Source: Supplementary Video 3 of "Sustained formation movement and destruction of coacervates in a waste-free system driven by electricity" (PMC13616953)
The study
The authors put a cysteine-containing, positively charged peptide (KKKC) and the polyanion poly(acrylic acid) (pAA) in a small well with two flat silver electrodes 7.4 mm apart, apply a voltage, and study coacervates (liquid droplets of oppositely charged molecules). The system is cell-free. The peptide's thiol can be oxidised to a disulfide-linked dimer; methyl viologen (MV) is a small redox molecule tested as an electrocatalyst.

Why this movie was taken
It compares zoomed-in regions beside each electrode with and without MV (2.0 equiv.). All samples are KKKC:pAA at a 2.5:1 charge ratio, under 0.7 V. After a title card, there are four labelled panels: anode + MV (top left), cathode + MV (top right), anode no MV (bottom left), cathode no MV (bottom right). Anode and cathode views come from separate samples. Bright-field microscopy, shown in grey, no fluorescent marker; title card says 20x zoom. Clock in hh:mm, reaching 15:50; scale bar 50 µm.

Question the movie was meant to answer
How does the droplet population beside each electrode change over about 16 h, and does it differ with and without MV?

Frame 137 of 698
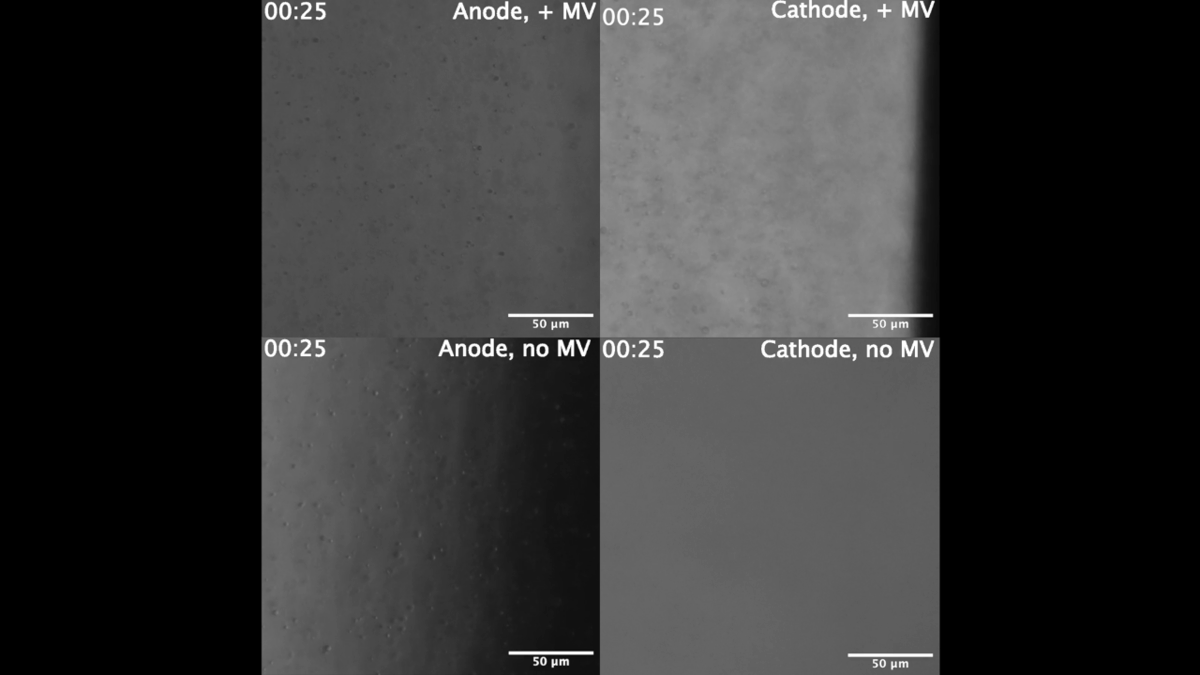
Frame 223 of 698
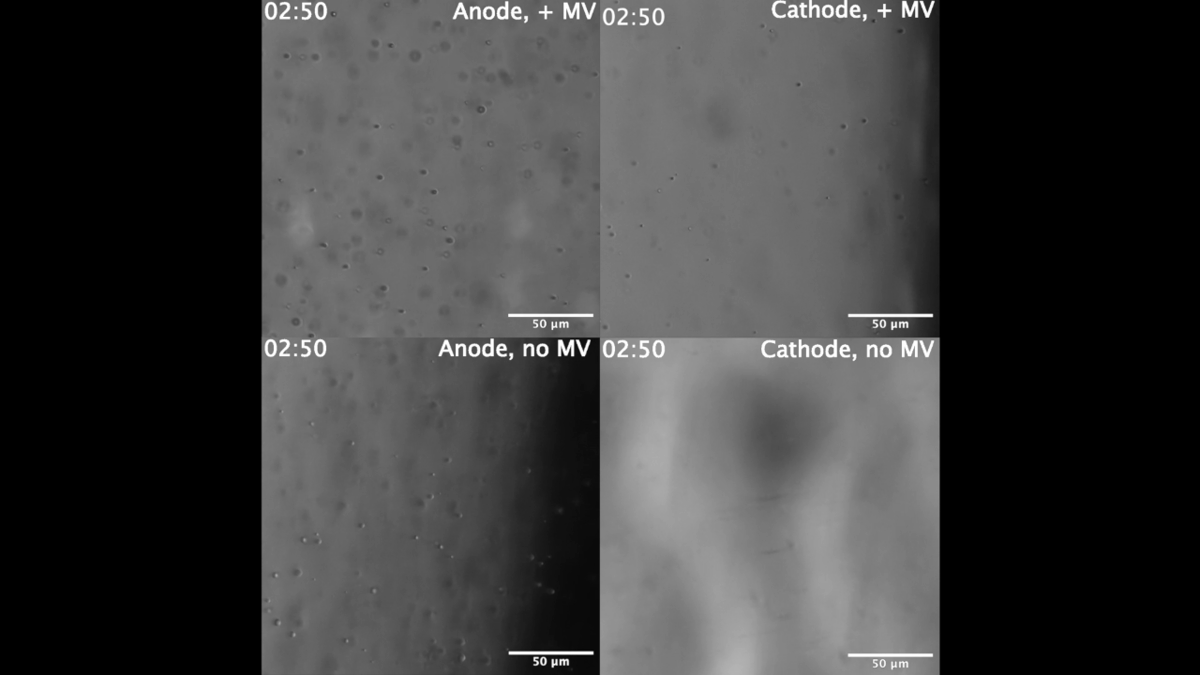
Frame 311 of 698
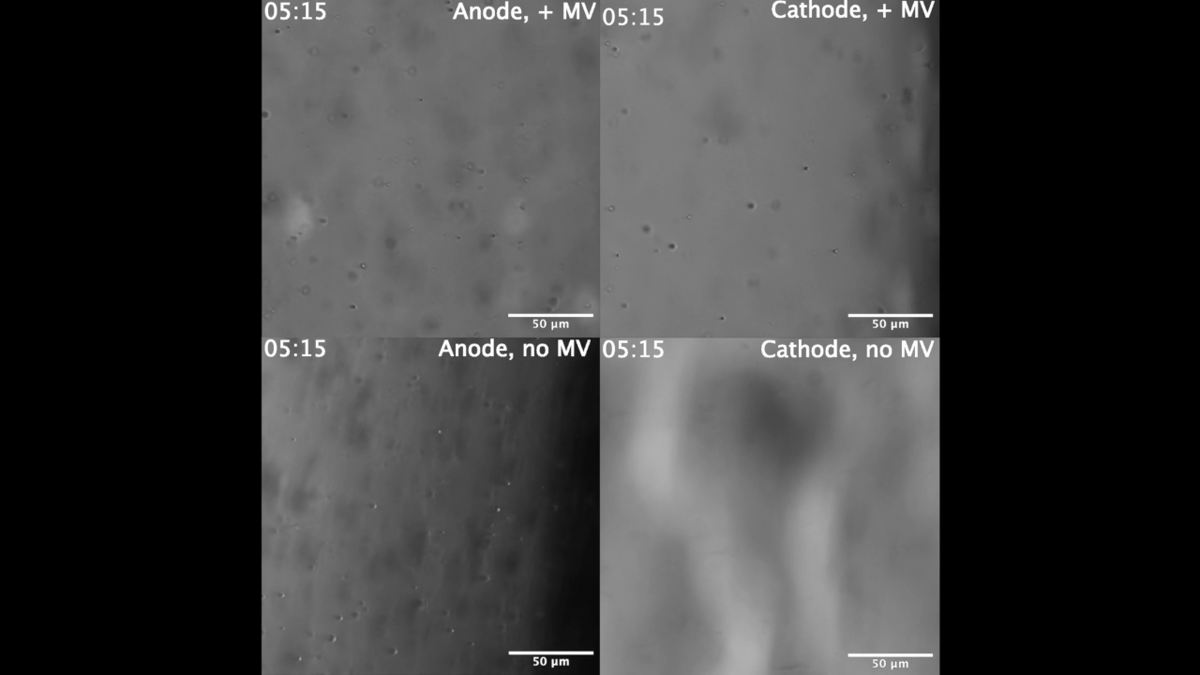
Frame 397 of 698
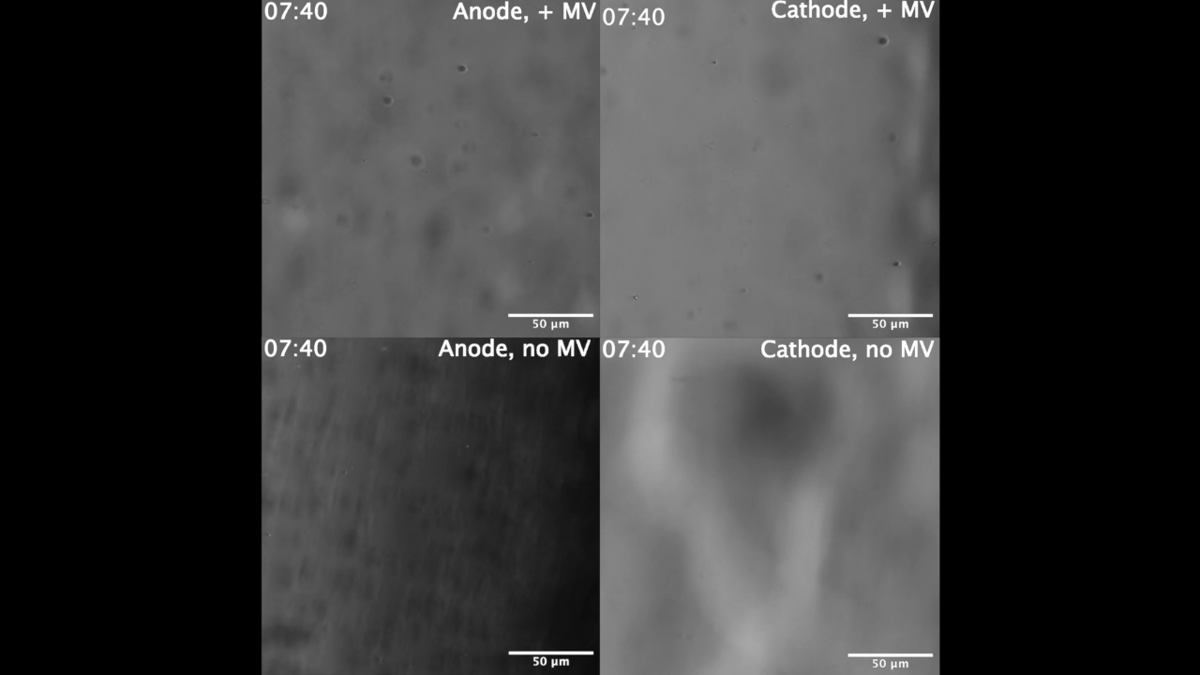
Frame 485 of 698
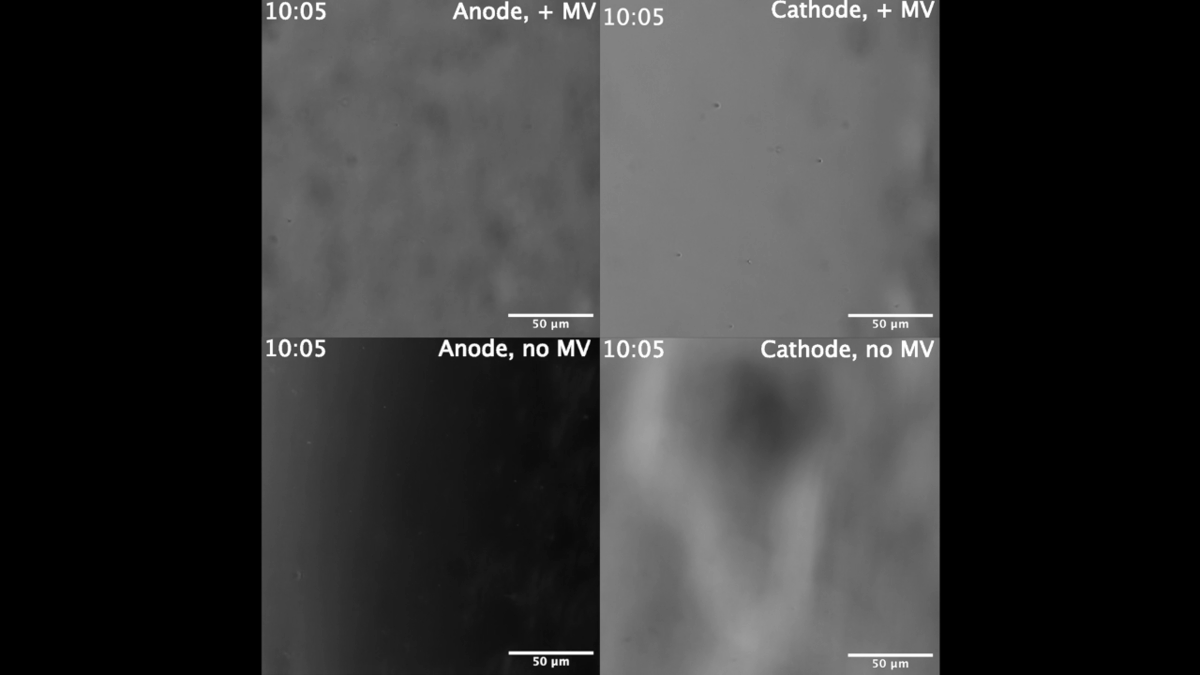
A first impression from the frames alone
Droplets leave and return in pulses rather than declining steadily. The frames show a sparse region at 02:45-02:50, a full one at 03:20, an almost empty one at 03:50, modest returns at 05:15 and 06:30, and near-emptiness at 06:00. Steady disulfide reduction at an electrode would be expected to clear droplets gradually, from the electrode outward. Here the whole roughly 200 µm field empties at once, while soft fixed shadows near the electrode stay visible, so focus loss alone is an incomplete explanation. I infer that packets of droplet-rich and droplet-poor liquid pass through the view, carried by electrophoresis, electro-osmosis or convection. A less likely alternative is cyclic dissolution and recondensation as local peptide charge ratio or pH crosses the phase boundary.

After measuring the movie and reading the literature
Droplets near one electrode vanish, then partly return
In one recording of an electrically driven droplet cell, droplets almost disappeared beside one electrode for about forty minutes and then partly came back; the cause was not tested, and no regular rhythm was found.

What could not be tested comes first. The cause needs droplet velocities, focal stacks, a current record and a second sample; none is in the deposited movies. Main Fig. 5 could not be opened. Everything below rests on 1 of 1 +MV cathode recordings.

Droplets form where peptide is oxidised at the anode, drift to the cathode and are dissolved there with help from methyl viologen. The reader saw that droplets beside the cathode leave and return. That is correct for one deep event. Spot counts are 92-136 from 3:15 to 3:35, 43 at 3:40 and 1 at 3:45; they stay at 1-20 until 4:30 and reach 50 at 4:35. The same recording in Supplementary Video 2, at wider view, falls from 682 to 12 in 20 minutes in all five distance bins, flickers between 3 and 92, then reaches 161-228. The one usable comparison, the other +MV electrode, is steadier from 2 to 8 h (log-residual SD 0.20 against 0.70).

Repeated pulses are not established. No period stands out in 3 of 3 windows, and after about 5 h the contrast with the comparison is mixed (SD higher, variance/mean lower).

Focus is only partly excluded. A fixed background pattern shows no step at 3:40-3:45, but it is strongest during the gap, and the template came from that period. A second low near 10.6 h coincides with small optical changes. Slow drift, or a droplet stream moving in depth, remains possible (28%).

My leading explanation is patchy delivery by flow (50%), inferred and not seen. At 12.5 µm/s (measured without viologen) droplets cross the view in about 16 seconds, so 5-minute frames sample fresh liquid, and any supply change would empty the field together. The reader's field-wide argument therefore does not single out flow. The authors mention convection and sinking. Interrupted voltage (10%) and cyclic chemistry (7%) are untested.

The text and supplementary figures I read or viewed (S18, S19, S23) do not report the gap. S19 is flat at 3-4 h because grey value does not register it; my own grey curve is flat too. The nearest other paper opened, PMC11865504, shows true periodic droplet oscillation with a known mechanism, which this is not.

A by-product: Video 3's two +MV panels match Video 2's oppositely titled sections at 21 of 22 times each. Grey curves and the order of droplet appearance favour Video 3's labels, so Video 2's cards are probably swapped.

Overall: a real, single, unreplicated event with an undecided and probably ordinary cause.

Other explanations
1. Droplet stream moved in depth, or slow focal drift past a thin layer (about 28%). For: one plane filmed, droplets sink and leave focus, pattern amplitude peaks in the gap, the 10.6 h low coincides with an optical change. Against: blurred moving droplets also vanish at 3:45; no step in the pattern.
2. Interrupted voltage or droplet production (about 10%). For: collapse and return in one sample. Against: nothing measured; no current record.
3. Cyclic dissolution and recondensation (about 7%). For: whole field clears. Against: no rhythm; neither shrinking nor renucleation can be tested at 5-min sampling.
4. Abrupt focus, stage or illumination change (about 5%). For: frame-to-frame brightness jitter stops around the event. Against: no step in edge or fixed pattern.

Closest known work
PMC13616953 (source, opened): same recording; reports decline and steady state and mentions convection. Left as new: one unreported emptying and partial return.
PMC11865504 (opened, passages): nearest other paper. Fuel-driven coacervates oscillate in number with a period of minutes through sedimentation, fusion, shrinkage and renucleation. Same: droplet number falls and returns. Differs: periodic, confined, chemically fuelled, mechanism shown; here one event, no period, no mechanism.
Abstract only: PMC4756681 (coacervates in electric fields with vacuole cycles and size fluctuations; within droplets, not supply); PMC12520479 (density-driven mass transport at fouled electrodes; no droplets); PMC6289104 (simulated electro-osmosis and electrophoresis of droplets; no pulses).

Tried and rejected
Repeated frames: every third kept frame duplicates the last; removed. Preferred period: none in 3 of 3 windows for this recording; the other +MV electrode gave p=0.013 in one window, but at the full window length, i.e. a trend. Grey level: weakly anticorrelated with counts (rho -0.25, p=0.019) but flat across the event, so not usable as a count. No-MV panels and Video 5 counts are contaminated by fixed texture or vignetting; their SDs (0.39, 0.13, 0.09 at 2-8 h or the available part) were not used. Detector check: about 92-136 spots in visibly full frames, 1-9 in visibly empty ones.

